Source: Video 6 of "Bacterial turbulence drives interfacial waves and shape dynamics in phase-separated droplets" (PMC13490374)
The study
The authors mix polyethylene glycol (PEG), dextran and motile E. coli (BW25113). The polymers separate into dextran-rich droplets in a PEG-rich liquid, and the bacteria go into the dextran-rich phase. They vary bacterial density and study the droplet interface by imaging, simulation and theory.

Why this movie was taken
It belongs to the high-bacterial-density part (bacteria about 34 ± 3% of droplet volume). Top left: confocal 3D view from above; grey is fluorescent dextran marking the dextran-rich phase; bacteria carry no separate label. Box 67.3 × 67.3 × 54 µm; scale bar 10 µm, valid at the uppermost surface; clock in seconds, from -0.7 to 61.4 s. Top right: surface (teal) of a simulated active droplet in a 128 × 128 × 128 box; counter in time steps (0 to 900), scale bar 20 simulation units. Bottom: droplet aspect ratio against time, experiment red (lower axis, s), simulation blue (upper axis, steps). The horizontal dashed line is near π, the classical Rayleigh-Plateau threshold for passive liquid.

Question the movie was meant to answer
What shape does a droplet with dense bacteria take over time, and how does a simulated active droplet compare?

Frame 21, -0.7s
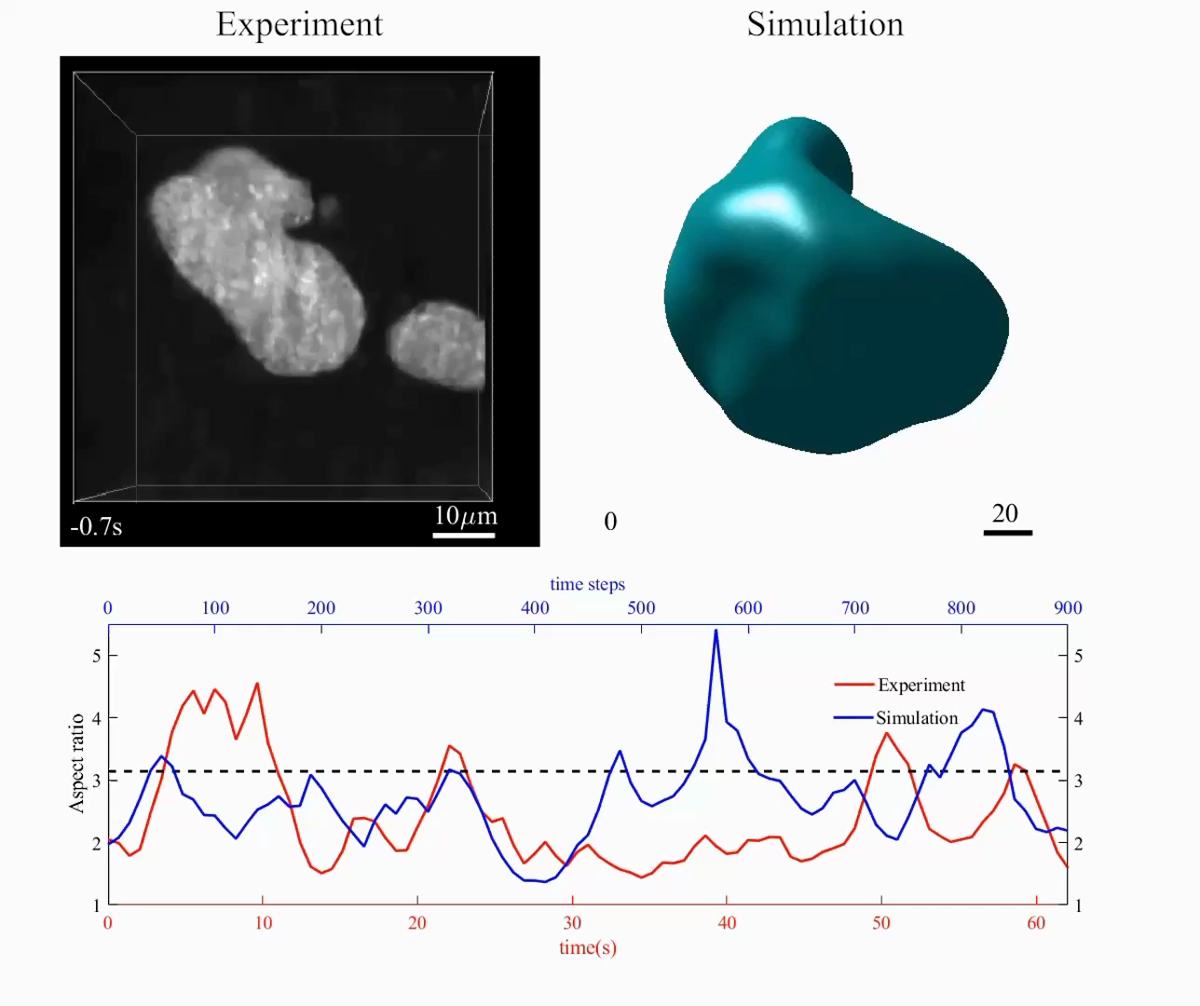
Motile *E. coli* packed into a dextran-rich droplet are pushing against the boundary that confines them. Each cell turns its flagella with ion-driven motors and, as a "pusher", drives fluid outward along its body axis. In other dense suspensions, such cells align and generate collective jets and swirls. The opposing force is interfacial tension, which pulls a passive droplet toward a sphere but is typically extremely low between PEG and dextran phases, so bacterial stresses can plausibly compete with it. The experiment asks what shapes result at about 34% bacteria by volume, and whether a simulated active droplet behaves similarly. A passive liquid cylinder becomes unstable to pinching once its length exceeds about π times its diameter, hence the dashed line.

The droplet is already far from spherical: the dextran marks a body roughly 45 µm long, with a hooked lobe curling over a deep notch. Tension alone would smooth out that concavity, so active stress is probably sustaining it, though one frame cannot exclude a recent merger. The grainy dextran signal probably reflects crowded cells, but individual unlabelled bacteria cannot be identified. A neighbouring droplet is cut off by the imaging box. The simulated droplet also bears a lobe, and both traces start near aspect ratio 2, below the threshold.

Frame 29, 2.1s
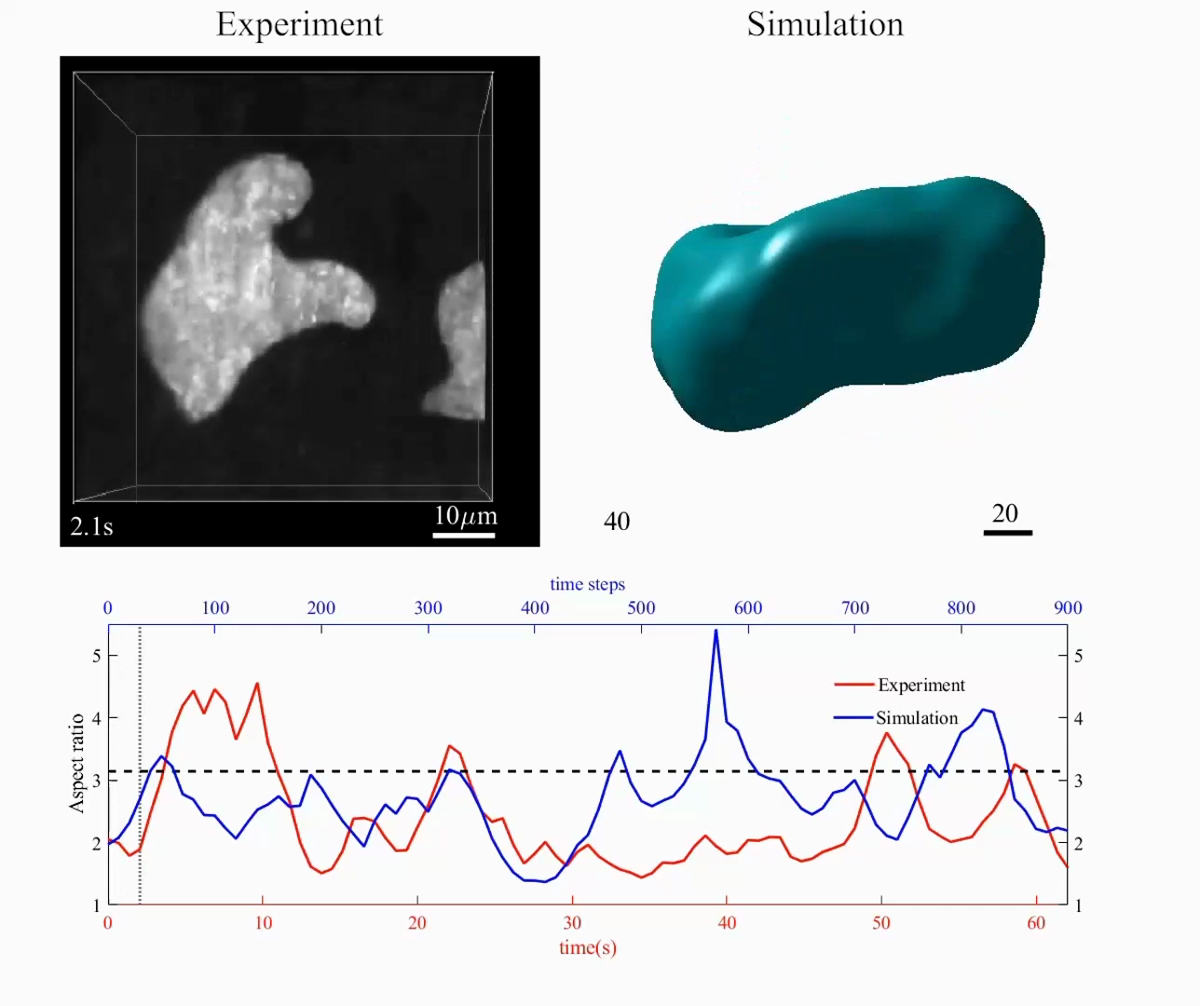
The bacteria are redistributing the droplet's contents faster than interfacial tension can round it up, turning a two-lobed body into a branched one in under 3 s. The old hook first straightens out. Then, within about a second, dextran-rich material bulges into a new pointed lobe on the opposite flank, while the former broad end thins to an arm about 10 µm wide and a new hooked lobe curls above it, leaving a deep cleft between them. Relaxation after a merger should only smooth concavities, so this new cleft strengthens the case for active stress. An arm several cell lengths across suggests groups of cells swimming or pushing together, probably as a jet, though their alignment is not visible. The neighbouring droplet also turns angular, so the activity is not peculiar to one droplet.

The droplet's aspect ratio stays near 1.9 because it branches rather than lengthens. The simulated droplet instead retracts its lobe and stretches into a bar, its ratio rising to about 2.7.

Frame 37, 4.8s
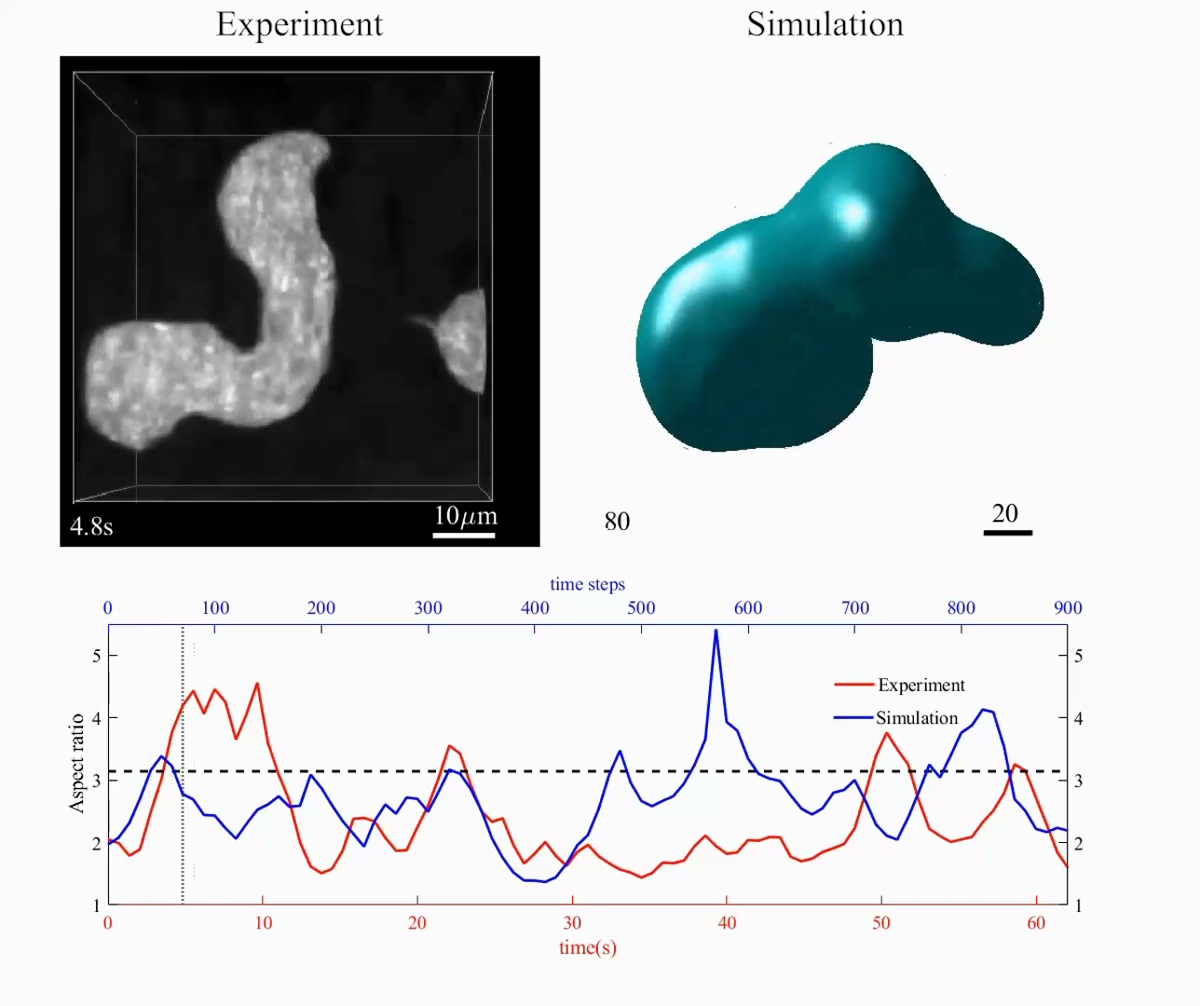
The bacteria now stretch the branched droplet into a single curved column. The side arm shortens and swings against the upper lobe, and the cleft between them closes by 4.1 s. Meanwhile the opposite, pointed end advances outward, so dextran-rich fluid and cells are probably flowing from the retracting arm into the lengthening body. Tension can absorb an arm, but it would not lengthen the droplet. Cells aligned along the column would push fluid outward at both ends. The column then bends sharply near its middle, as expected if extensile alignment is itself unstable to bending, though cell orientation remains unseen.

The aspect ratio climbs from 1.9 to about 4.2, crossing π near 3.5 s without pinching, but about a second above threshold is too brief to show stabilisation. The neighbouring droplet extends a thin spike, perhaps pushed out by one or a few swimmers. The simulated droplet peaks near 3.4, then also bends and sprouts a hump and narrower arm, its ratio falling to about 2.8.

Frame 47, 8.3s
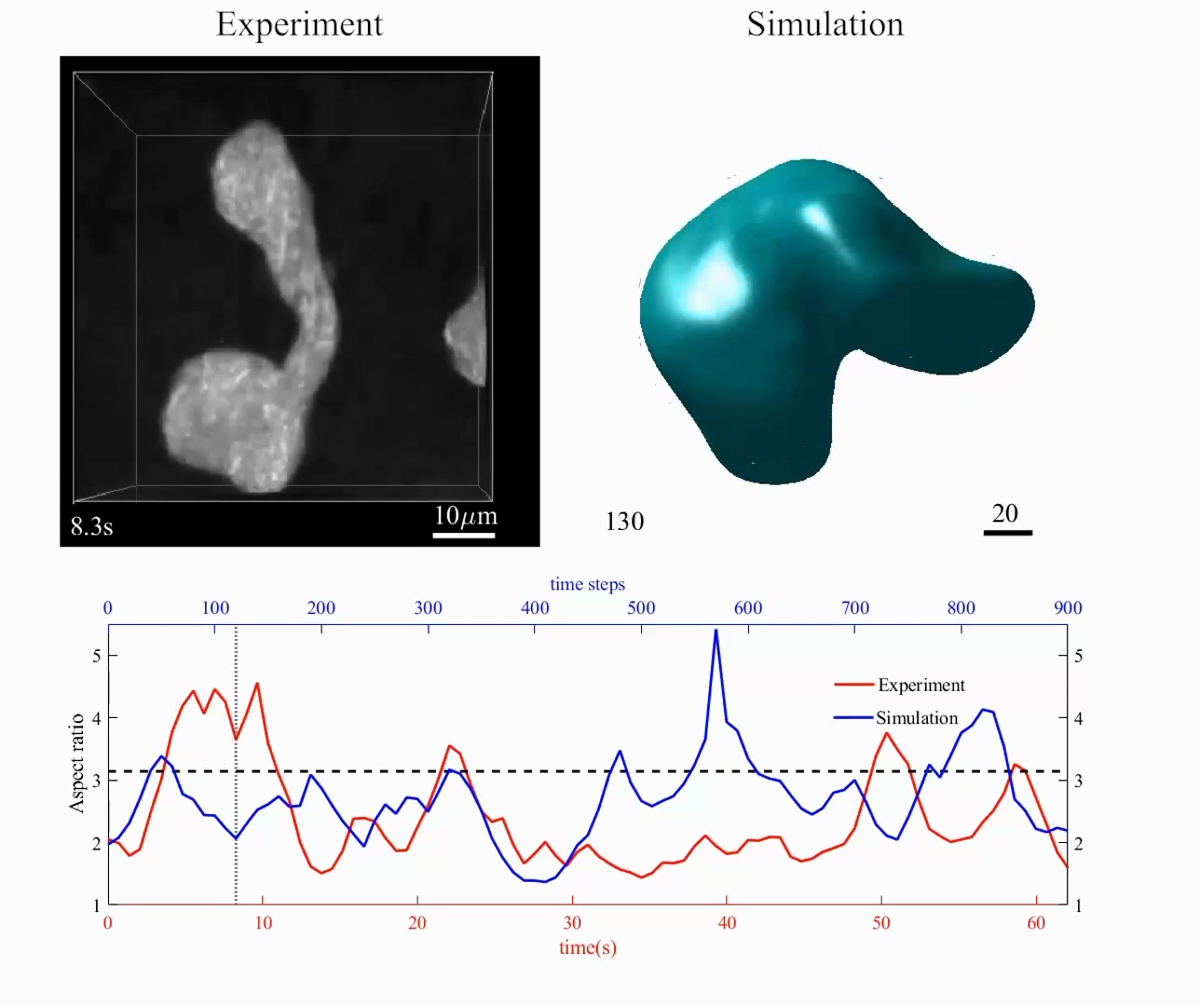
The bacteria fold the column and then draw it out into a dumbbell. The lower arm swings up toward the shaft by about 6 s, continuing the earlier bend, and then the cleft fills as the arm gathers into a bulb roughly 20 µm across. Meanwhile the shaft thins from about 12 to 6 µm at its narrowest, so its contents are probably draining into the end lobes. Extensile stress from cells aligned along the shaft could do this, and fine streaks along the neck hint at such alignment, but individual cells are not resolved. Tension could also squeeze fluid out of a thin neck, as in early Rayleigh-Plateau pinching.

The neck nevertheless holds with the aspect ratio above π for nearly 5 s, dipping from about 4.4 to 3.7. Active flow may be countering pinching, though the passive breakup time is needed to judge. The images at 7.6 and 8.3 s look identical, so the neck's apparent pause there is not evidence of stability. The neighbour's spike retracts within a second, suggesting that such protrusions need sustained pushing. The simulated droplet reabsorbs its hump while extending a new leg, its ratio falling to about 2.1.

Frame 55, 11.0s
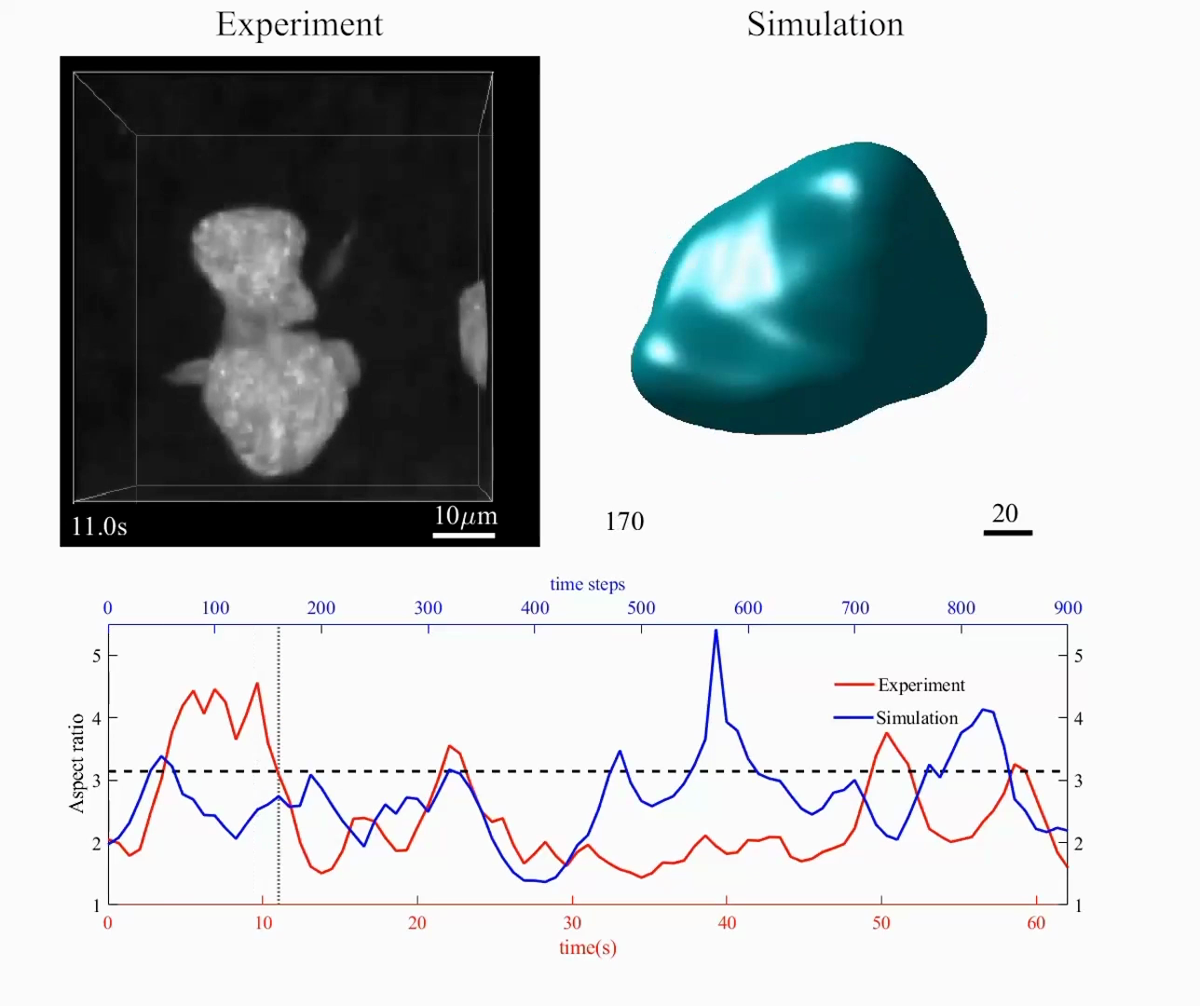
The droplet comes close to pinching in two, but the bacteria and fluid inside probably reverse the process. The neck stays about 5 µm wide from 9.0 to 10.3 s, while the aspect ratio peaks near 4.5. The end lobes meanwhile draw together, shortening the body in this view from about 60 to 44 µm by 11.0 s and leaving a short, dim bridge about 14 µm across. A Rayleigh-Plateau neck should keep draining, and faster as it thins, so the stall and reversal suggest that bacterial flows refilled it or drove the lobes together. Tension can also retract a dumbbell before it breaks, and tilting in depth could add to the apparent shortening.

A spike juts from the lower lobe from 10.3 s, as the lobes converge, so local pushing continues, probably by a few swimmers. A sliver beside the neck and upper lobe, first seen at 9.0 s, looks detached, though a dim link could be missed. The ratio falls to about 3.1, ending some 7.5 s above π without the main body visibly splitting.

The simulated droplet absorbs both legs into a wedge, yet its ratio rises to about 2.7, so some elongation may lie along the viewing direction.

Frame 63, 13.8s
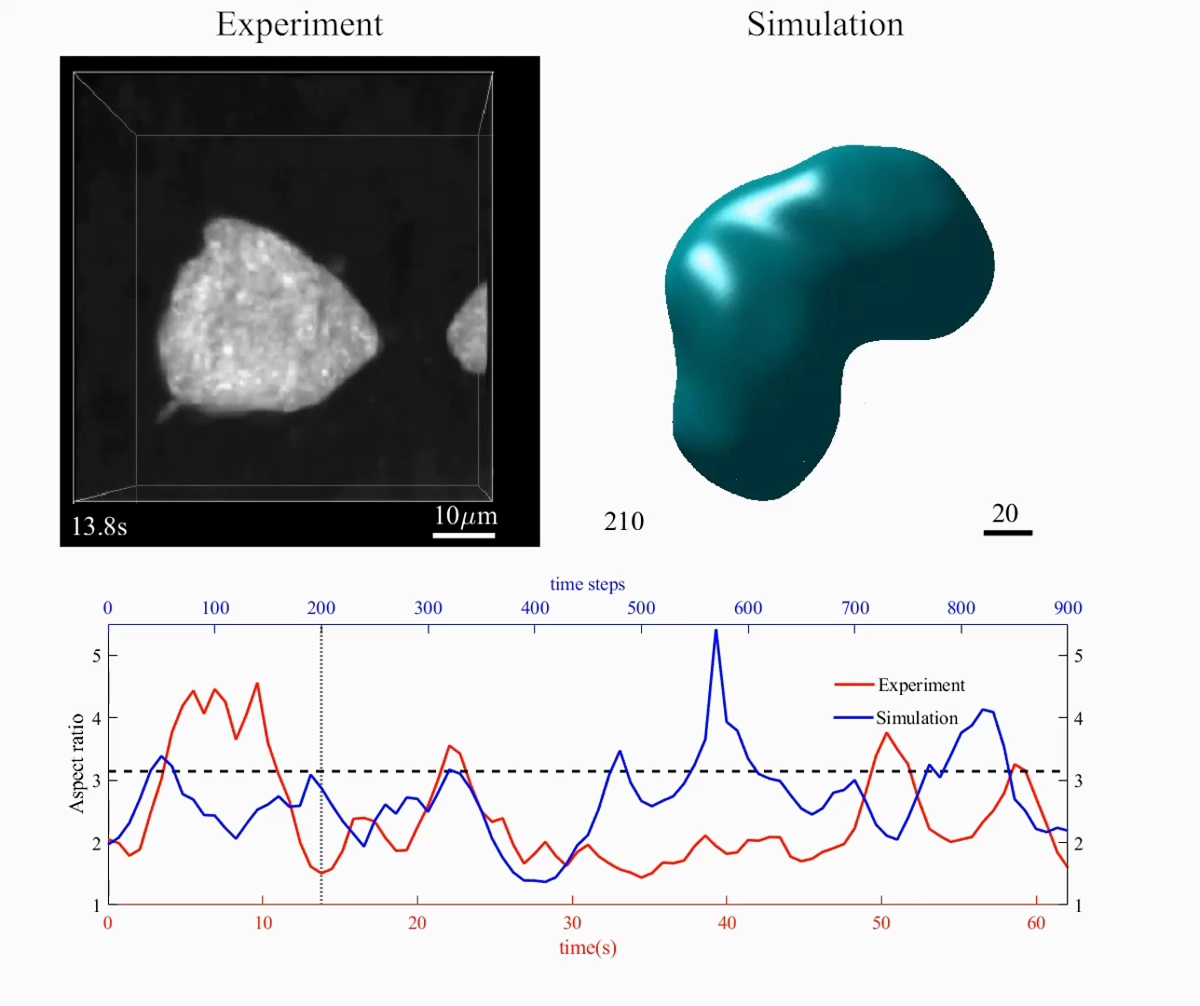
The droplet's two lobes flow back into one body, so the near-pinched neck is rescued rather than broken. The bridge broadens to just over 20 µm by 12.4 s, leaving a peanut with a shallow waist, and the waist is gone by 13.1 s. Because the neck itself fills, tilting in depth cannot be the main cause of the shortening. Tension favours this compaction once the lobes are close, and bacterial flows probably help carry cells and dextran-rich fluid back into the waist.

The bacteria do not let the droplet settle into a sphere: at 13.8 s it is angular, about 35 by 31 µm, and one corner has just advanced roughly 2-3 µm while the aspect ratio reaches about 1.5, its lowest so far. The detached-looking sliver comes to lie against the flank by 12.4-13.1 s and is only a faint nub at 13.8 s, so it is probably being reabsorbed. On the opposite flank the thin spike survives the whole merger, outlasting the large neck. The neighbour also bulges to a point.

The simulated droplet lengthens to a ratio near 3.1, then bends into an L, again resembling an extensile bend instability. The two droplets thus share behaviours, but not their timing.

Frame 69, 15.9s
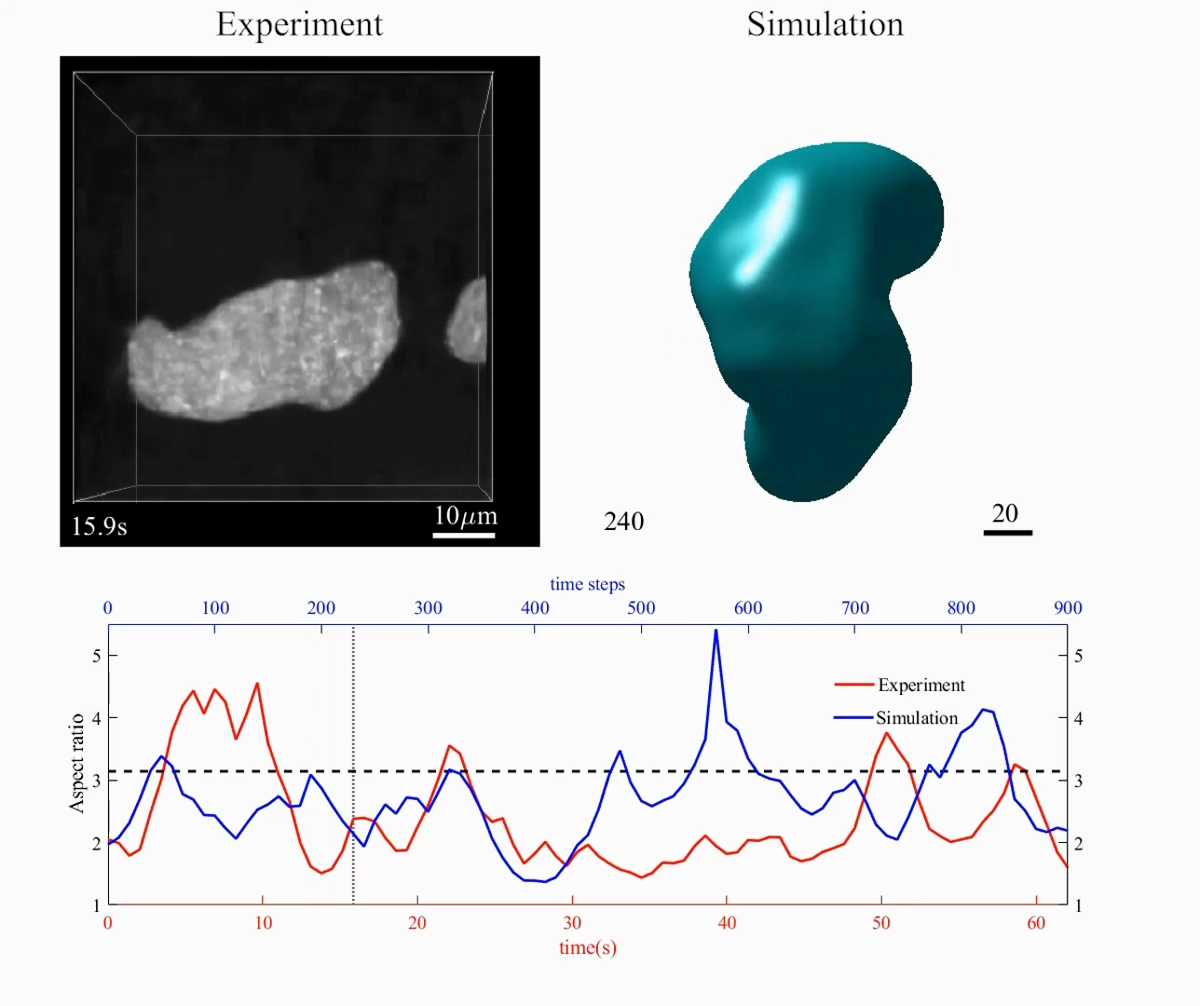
The bacteria stretch the droplet again from its most compact state, strong evidence that they supply the work, because interfacial tension or relaxation after a merger could not lengthen a nearly rounded body. By 15.2 s both ends have advanced, by about 6 and 4 µm, while the upper flank sinks inward; the body reaches about 45 µm long and 20 µm across. Outflow at the ends with inflow from the side is what aligned pushers would drive, though their orientation remains unseen. The aspect ratio climbs from 1.5 to about 2.4, still below π.

Small hooks form at the ends, and one is absorbed within about 0.7 s. The neighbour's point also rounds off, suggesting that tension erases fine features once local pushing stops.

The simulated droplet instead folds its L more tightly, narrowing the gap between its arms, then indents on the opposite flank. Its ratio falls from about 2.9 to 2.1, so it contracts overall while the real droplet extends.

